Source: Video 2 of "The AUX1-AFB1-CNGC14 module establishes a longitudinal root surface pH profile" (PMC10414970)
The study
The authors image pH at the surface of roots of 5-day-old seedlings with a pH-sensitive dye in the agar medium, and test what proton pumps, auxin transport and auxin signalling do to it.

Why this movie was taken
To follow surface pH at high time resolution in an untreated wild-type (Col-0) root growing vertically. The medium contains Fluorescein-5-(and-6)-sulfonic acid (FS), excited at 488 and 405 nm on a vertical-stage spinning disk microscope with a 10x objective. The 488/405 ratio rises with pH. The colour key is not given in the text; green is probably higher ratio (more alkaline) and magenta lower (more acidic). FS does not enter root tissue, so the colour of the root itself should not be read as pH. Single panel, root tip pointing down. The printed clock (min:s) runs from 00:00 to 49:50; Methods give 5 s intervals for such imaging, but the clock and frame count suggest about 10 s. No scale bar.

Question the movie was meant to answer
How is pH distributed along and on either side of a vertically growing root, and does it change or stay steady over time?

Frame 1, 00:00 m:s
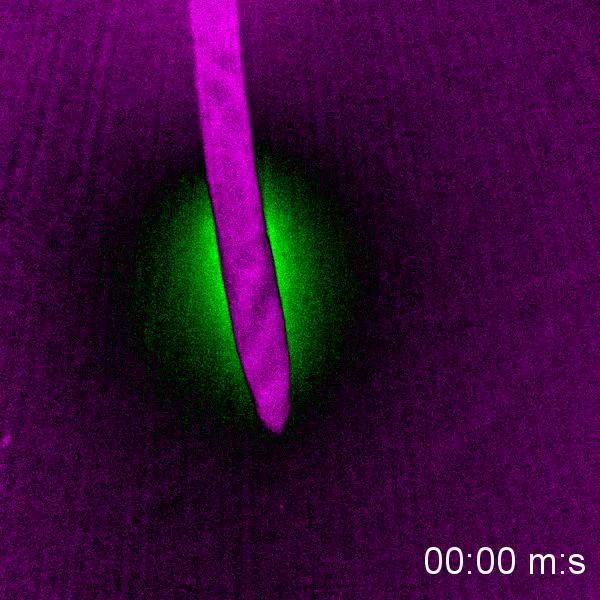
The growing Arabidopsis root tip sets the pH of its own surface by balancing proton export against proton uptake. From the apex shootward lie the root cap, the dividing meristem, the transition zone, the elongation zone, where cells lengthen rapidly, and the differentiation zone. In earlier work, plasma-membrane H+-ATPases (AHAs) acidify the wall and promote its loosening, while auxin uptake by AUX1, which carries two protons with each auxin, and rapid auxin signalling favour net proton influx, which raises apoplastic pH and restrains elongation [PMC10264606]. FS outside the root reports the resulting balance, and the movie tests whether that pattern holds steady in an unstimulated root.

At the start, the root already maintains a strongly zoned surface. Assuming the likely colour key, an alkaline domain flanks it from just behind the apex and peaks 3-4 root widths shootward, probably around the transition zone and early elongation zone. The domain fades into the agar over a few root widths, as expected if a sustained net proton sink is coupled to diffusion. It ends about 5.5 root widths from the tip. At a typical root width of about 0.12 mm that is near the far end of the elongation zone, which in kinematic work peaks about 0.35 mm from the tip and is about 0.5 mm long [PMC10671601]. Net export probably catches up only as cells finish lengthening. Both flanks are alkaline, but the domain reaches about half a root width farther shootward on one side and is stronger toward the tip on the other. One frame cannot show whether this offset persists.

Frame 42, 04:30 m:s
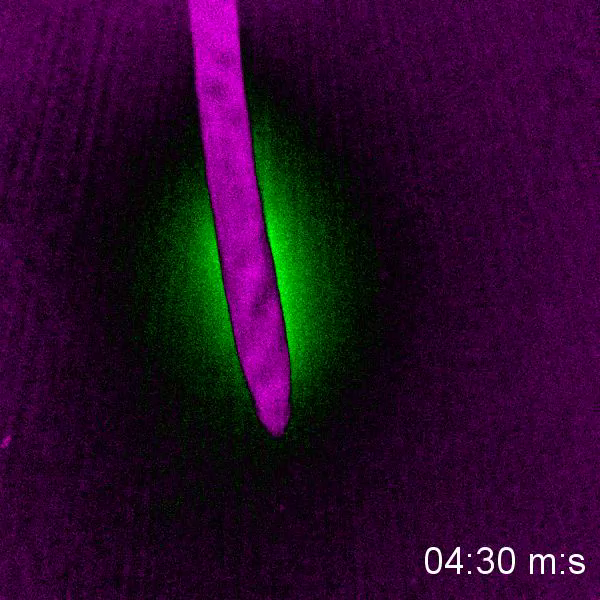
The root is redistributing its net proton fluxes within minutes. On both flanks the alkaline domain spreads shootward by about one root width in the first three minutes, to nearly seven root widths from the tip, probably alongside cells finishing elongation. The tip advances by only a small fraction of a root width, so growth cannot account for the shift. Cells there probably export fewer protons, take up more, or both; FS reports only the net result. Weaker AHA activity or a transient rise in H+ influx would fit, and H+ flux oscillations have been reported in roots and linked to nutation [PMC8153425].

The two flanks then respond unequally. The flank that already reached farther shootward keeps both its long reach and a strong alkaline band, which now peaks closer to the tip. The opposite flank fades after about 02:30, and its shootward front falls back by about half a root width. The tipward advantage noted earlier on that opposite side has therefore reversed. The overall zonation holds, but its boundary and side-to-side balance are dynamic; whether they oscillate remains open.

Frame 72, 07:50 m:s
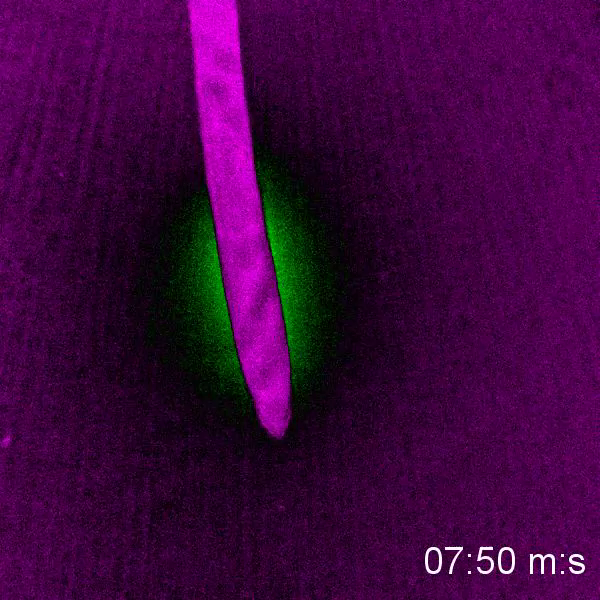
The root is pulling its alkaline domain back toward the meristem, undoing the earlier shootward spread. From about five minutes the shootward boundary retreats steadily, by about one root width on the strongly alkaline flank and about two-thirds of one on the other, while the tipward limit moves less. Beyond it, the surface beside the late elongation and probable differentiation zones begins to acidify on both sides. The cells there must be exporting more protons, taking up fewer, or both. Renewed AHA activity or waning H+ influx would each fit. Small buffer ions should diffuse across a root width in seconds to tens of seconds, so the halo can follow such flux changes with little lag.

The flank that had stayed strongly alkaline weakens most, leaving the two sides more nearly matched. The offset therefore looks transient so far. Part of the overall dimming may be technical, because the agar and the root, which holds no dye, shift too; the uneven retreat is better evidence for a local flux change. One expansion and retreat shows reversibility, not yet an oscillation.

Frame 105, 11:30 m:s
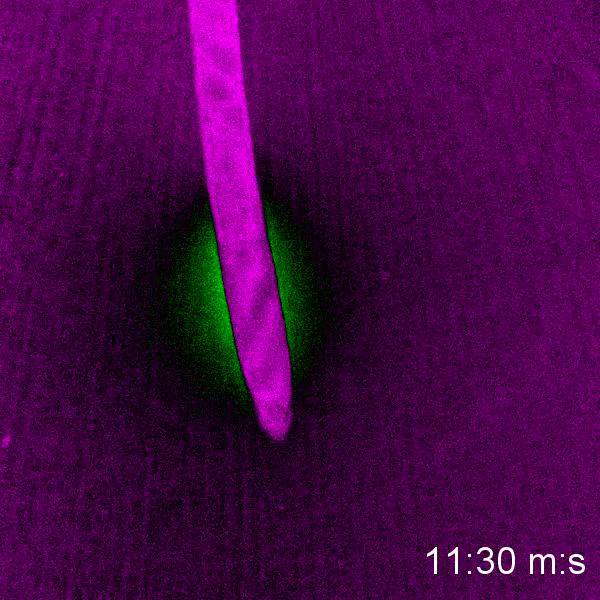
The root is shifting its net proton uptake from one flank to the other while continuing to shorten the alkaline domain. The flank that dominated at 04:30 keeps weakening to a low near 11:00, and its shootward boundary retreats by about one root width. The opposite flank instead strengthens beside the meristem and transition zone until about 10:30, while its boundary retreats only about half as far. The sides match near 08:30, and the opposite flank is then the more alkaline. The near match at 07:50 was therefore a stage in a reversal, not a return to balance.

The agar shifts too, so some overall dimming may be technical, but a uniform shift would not make one flank rise as the other falls. Epidermal cells on the weakening side are probably exporting more protons or importing fewer, and those opposite the reverse. An uneven auxin supply could do this, since auxin drives rapid H+ influx [PMC10264606]. The stronger flank is the underside of this slightly tilted root, as in gravitropic responses, but the earlier opposite bias and lack of visible bending make that link tentative. Farther shootward, the surface keeps acidifying and by 11:30 falls slightly below the surrounding agar.

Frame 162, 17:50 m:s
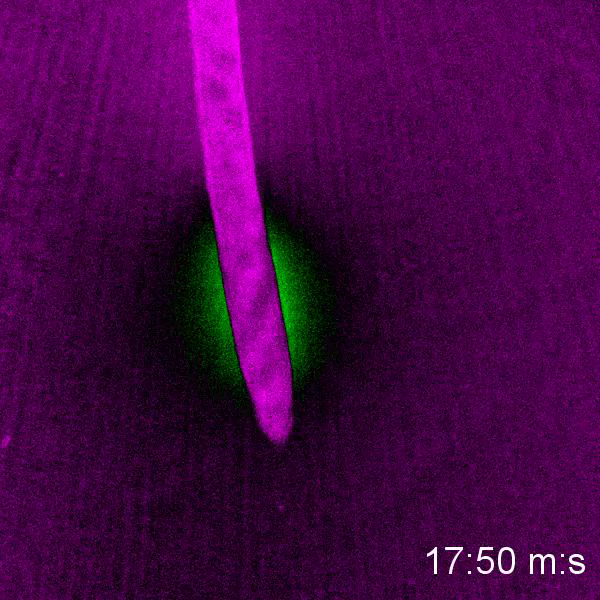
The root is swinging its net proton uptake back to the flank that dominated at 04:30. Beside the transition zone, that flank recovers over about three minutes from 11:00-11:30; the opposite flank stays strong at first, then weakens to a low near 15:00. The sides match near 13:00, the bias peaks about 15:00, dips near 17:00 as the stronger flank sags, and persists to 17:50. Cells on the two sides are therefore probably adjusting H+ influx, AHA export or both partly independently. The bias has now reversed and returned, which suggests alternation, but one such cycle sets no period. With the upper flank of the tilted root now more alkaline, the tentative gravitropic link weakens. In turned wild-type roots filmed for the same study, the lower flank stays the more alkaline for tens of minutes.

Shootward of the alkaline domain, the acidification under way since about 05:00 becomes a distinct lower-ratio halo on both sides. It lies more than about 5.5 root widths from the tip, probably beside the late elongation and differentiation zones. Because the halo is strongest near the root, it fits stronger net proton export, probably by AHAs, better than a uniform imaging shift. The alkaline domain shortens further, its shootward end retreating about a third of a root width on both flanks while the tip advances only slightly.

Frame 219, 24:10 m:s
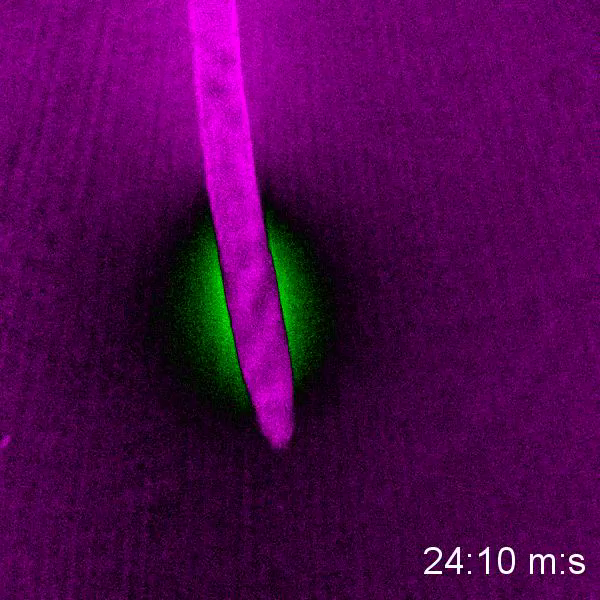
The root is moving its net proton uptake back toward the flank that dominated at 11:30. The opposite, upper flank first strengthens to a clear lead around 20:00. The weaker side then recovers from about 21:00 and the two nearly match by 22:00-23:00. By 24:10 they are level where the alkalinity peaks, the recovering side leads toward the apex, and the upper flank keeps a slight edge shootward. The recovering side's alkaline zone also spreads along the younger meristem toward the apex, farther than the tip advances, so its epidermal or outer root-cap cells have probably increased H+ influx or reduced AHA export. A second swing in this direction strengthens the case for alternation, but the spacing is too poorly defined to call it a rhythm. The shift is again toward the underside without visible bending, so gravity remains an uncertain cause.

Cells beyond the alkaline domain, probably in the late elongation and differentiation zones, meanwhile acidify their surroundings further, with a stronger, wider low-ratio halo. Because this happens while the meristem's surface becomes more alkaline, a uniform imaging shift cannot explain both. The shootward boundary between the domains barely moves.

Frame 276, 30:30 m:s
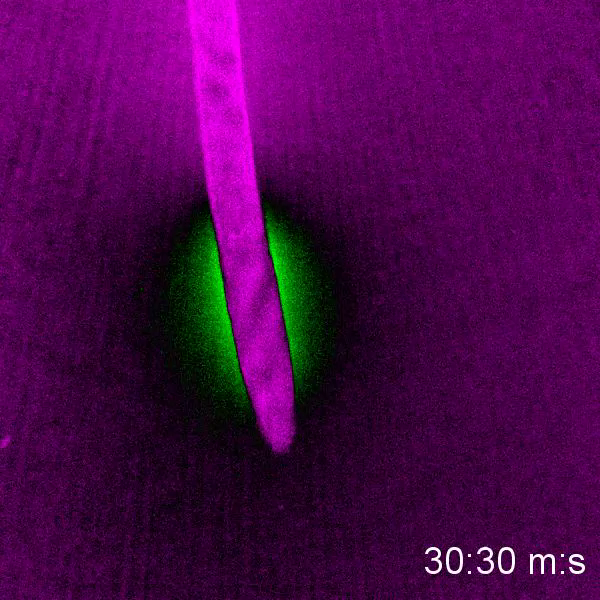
The root swings its net proton uptake across and back again, faster than before. By 26:20 the upper flank has edged ahead, and it leads clearly at 27:20-28:20. The underside then recovers, drawing level by about 29:00-29:30. At 30:30 the flanks are matched where alkalinity peaks, with the underside ahead toward the apex. During that recovery the upper flank stays strong at first, so the root's alkaline surface ends somewhat stronger than at 24:10. Epidermal cells on each side therefore probably adjust H+ influx or AHA export partly independently, rather than passing a fixed flux between them.

Repeated reversals now make alternation convincing, but the spacing is uneven, arguing against a fixed period. Without visible bending, a sustained gravitropic asymmetry is a poor explanation; local fluctuations in auxin-linked H+ influx or pump activity are possible, though FS cannot distinguish them.

The acidic halo farther shootward, probably beside the late elongation and differentiation zones, persists and deepens slightly. Its boundary with the alkaline domain stays nearly fixed as the tip advances slightly. Zonation is thus steadier than the side-to-side balance in this interval.

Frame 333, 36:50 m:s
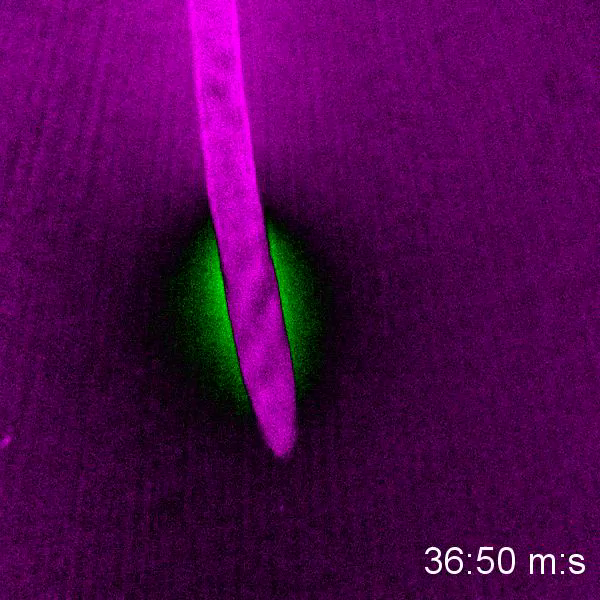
The root swings its net proton uptake across and back again, then lets the whole alkaline domain subside. From about 30:30 the underside fades while the upper flank strengthens, so the upper flank is clearly more alkaline by 32:40-33:40. The two nearly match by about 35:20, and the underside holds a slight lead from 35:40. This reversal comes mainly from the upper flank fading, with a smaller recovery on the underside, so epidermal H+ influx has probably waned on the upper side or AHA export has risen.

By 36:50 both flanks are weaker than at 30:30, and the domain's shootward end has retreated by about a quarter to a third of a root width, more than the tip has advanced. The boundary is therefore not strictly fixed. The acidic halo farther shootward also fades slightly, mostly after 33:40. Because the two zones change in opposite pH directions, a uniform shift cannot explain both; net uptake and net export may both be easing, though reduced image contrast could contribute.

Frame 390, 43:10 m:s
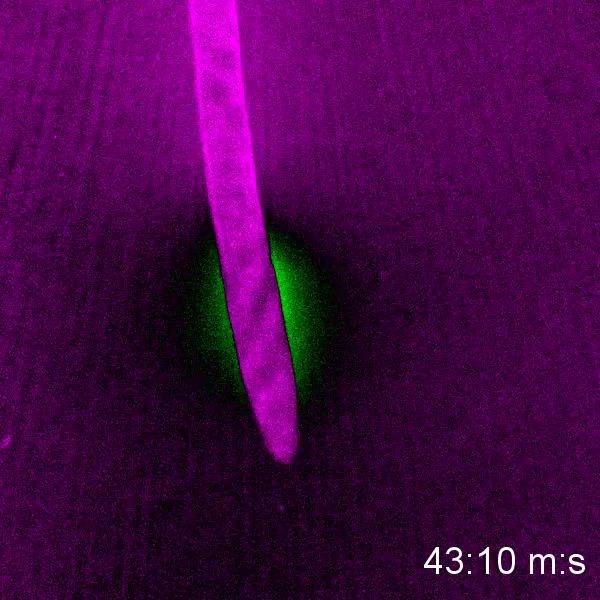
The root swings its net proton uptake back to the upper flank, now by letting the underside fade first. The underside's slight lead is gone by about 38:00, and the upper flank edges ahead by 39:00. Both flanks then weaken to about 41:00. Only the upper one recovers, modestly, while the underside keeps sinking, so the upper flank leads distinctly by 43:10. Its epidermal cells have probably regained H+ influx or cut AHA export while underside cells have not, another sign that the two sides are regulated partly independently.

The alkaline domain also continues to shorten. Its shootward end retreats by roughly two-thirds of a root width on the underside and about a third on the upper flank, while the tip advances only about a tenth. Cells at that end, probably in the elongation zone, have shifted toward net proton export. The acidic halo farther shootward stays at about its reduced strength, so the easing of export suggested at 36:50 has neither reversed nor gone much further. The root still shows no visible bending, so these short-lived biases have no obvious growth consequence here.

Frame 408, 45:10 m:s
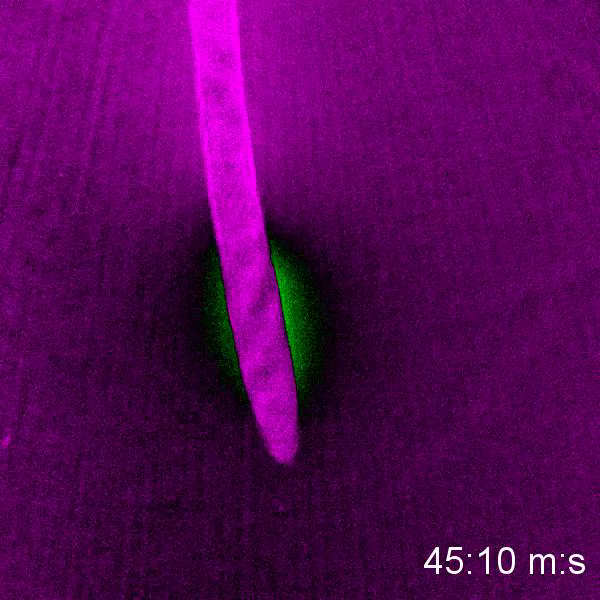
The root holds its proton-flux bias toward the upper flank, with no clear change in either flank by the end of the interval. The upper flank stays clearly more alkaline throughout, and the underside keeps only a thin band beside the meristem and transition zone, sinking to its lowest near 44:30 before steadying. This interval shows no reversal, so a bias can last several minutes, which fits partly independent regulation of epidermal H+ influx or AHA export on each flank.

Both sides look slightly dimmer and narrower at the end, but the distant agar shifts to a lower ratio by a similar amount, so this is mostly technical rather than a fall in net uptake. The domain's shootward end barely moves. The same caution applies to the acidic halo farther shootward, which persists without clear evidence of stronger export. The tip barely advances and the root does not visibly bend.

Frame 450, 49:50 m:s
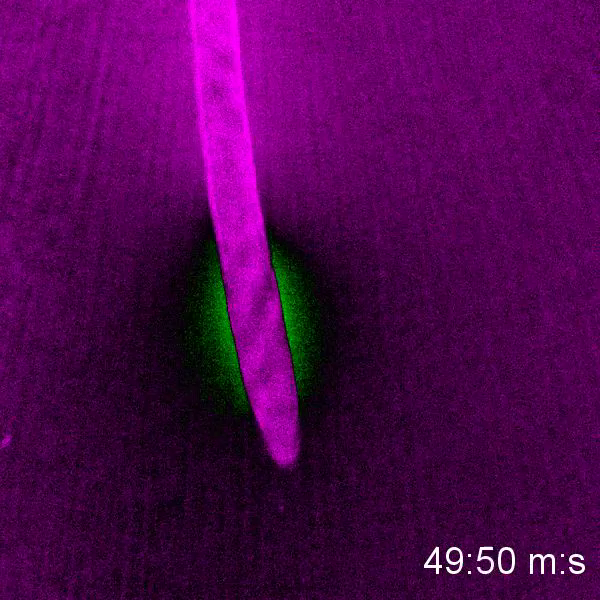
The root lets its upper-side bias decay and ends close to balance, as the underside regains net proton uptake. The underside begins to recover at about 46:30 while the upper flank is still strong, and the upper flank then weakens gradually. Beside the meristem the sides match at about 47:30-48:00 and the underside then leads. Where alkalinity peaks they draw level only near 49:00, and by 49:50 they are nearly equal. The underside's alkaline domain also widens into the agar by about a third of a root width and reaches slightly farther in both directions along the root. Underside epidermal cells have probably raised H+ influx or lowered AHA export, while upper cells did the reverse. The overlap again fits partly independent regulation, and the recovery shows that the underside's earlier fading was not a lasting loss of net uptake.

Over 50 minutes, the alkaline domain around the meristem, transition zone and early elongation zone persists, while its extent and side-to-side balance fluctuate within minutes. The acidic halo farther shootward has held since it formed. The tip advances only about two-thirds of a root width and shows no visible bending, so these reversals have no obvious growth consequence here. FS cannot tell whether auxin-linked influx or pump activity drives them.

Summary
The root tip sets its surface pH by balancing H+-ATPase-driven proton export against proton influx, which earlier work links to auxin uptake and signalling [PMC10264606]. If the likely colour key is right, the late meristem, transition zone and part of the elongation zone act as a net proton sink, keeping an alkaline domain on both flanks that peaks about 3 root widths from the tip. Beyond about 5-5.5 root widths, probably where cells finish elongating and differentiate, the balance tips toward export. The surface there acidifies steadily from about 05:00, and a lower-ratio halo is clear by 13:40. The alkaline domain spread shootward by 03:00-04:30 and retreated until about 18:00. Its stronger side kept changing: upper flank at 04:30, underside at 11:30, upper at 15:00-20:00, near balance at 24:10, upper at 27:40 and 33:10, underside slightly at 36:30, upper at 43:10-46:00, and near balance at 49:50. The two flanks rose and fell almost independently, so epidermal cells on each side probably adjust their fluxes separately. By the end the domain was shorter and narrower, while the tip had advanced about two-thirds of a root width at a steady pace without visible bending.

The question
This movie partly answers it. Along the root, the surface is alkaline beside the meristem, transition zone and probable early elongation zone, and, once the halo has formed, more acidic farther shootward, probably beside the late elongation and differentiation zones. The same dye in later work also gave higher pH where cells elongate fastest and lower pH in the differentiation zone [PMC13384898]. Both flanks share this pattern but are often unequal: the underside leads at 11:30, the upper flank at 43:10, and they are nearly matched at 49:50, with the underside ahead only toward the tip. Zonation is therefore maintained, while its extent and side-to-side balance change within minutes. The limits are one root, a slight tilt, no scale bar, an inferred colour key, no pH calibration and agar drift that explains some dimming.

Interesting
1. The alkaline bias changes sides, with separate upper-side leads peaking about 5-13 minutes apart. After subtracting the agar, the flanks show no same-time correlation, so this is not a simple see-saw; underside peaks often follow upper ones by 2-5 minutes, and changes near the meristem tend to precede those farther shootward by up to about a minute. Fluctuating auxin-linked influx that travels around or along the root could do this. I am confident that the bias changes sides, but not in a period or the lags. Gravistimulated wild-type roots of the same study instead keep their lower flank the more alkaline for tens of minutes. Flank-resolved ratios and growth tracking in many roots, including *aux1*, *afb1* and AHA mutants, would test this.

2. The alkaline domain contracts from both ends relative to the apex: its tipward limit moves less than the tip advances, leaving about one root width of apex without a strong halo by 49:50, and its shootward end comes 1-1.4 root widths closer to the tip. Cells at both ends may be losing net influx as they adapt to mounting or light. Confidence is moderate, because of drift. Longer recordings with less light and calibrated pH would help.

3. The acidic halo emerges while the tip keeps a steady pace of about 0.8 root widths per hour. Export may rise without faster elongation, in line with work finding that local growth rate does not track surface or wall pH [PMC13384898]. Confidence is moderate. Pump inhibition and an apoplastic pH sensor, combined with cell-length tracking, would test it.

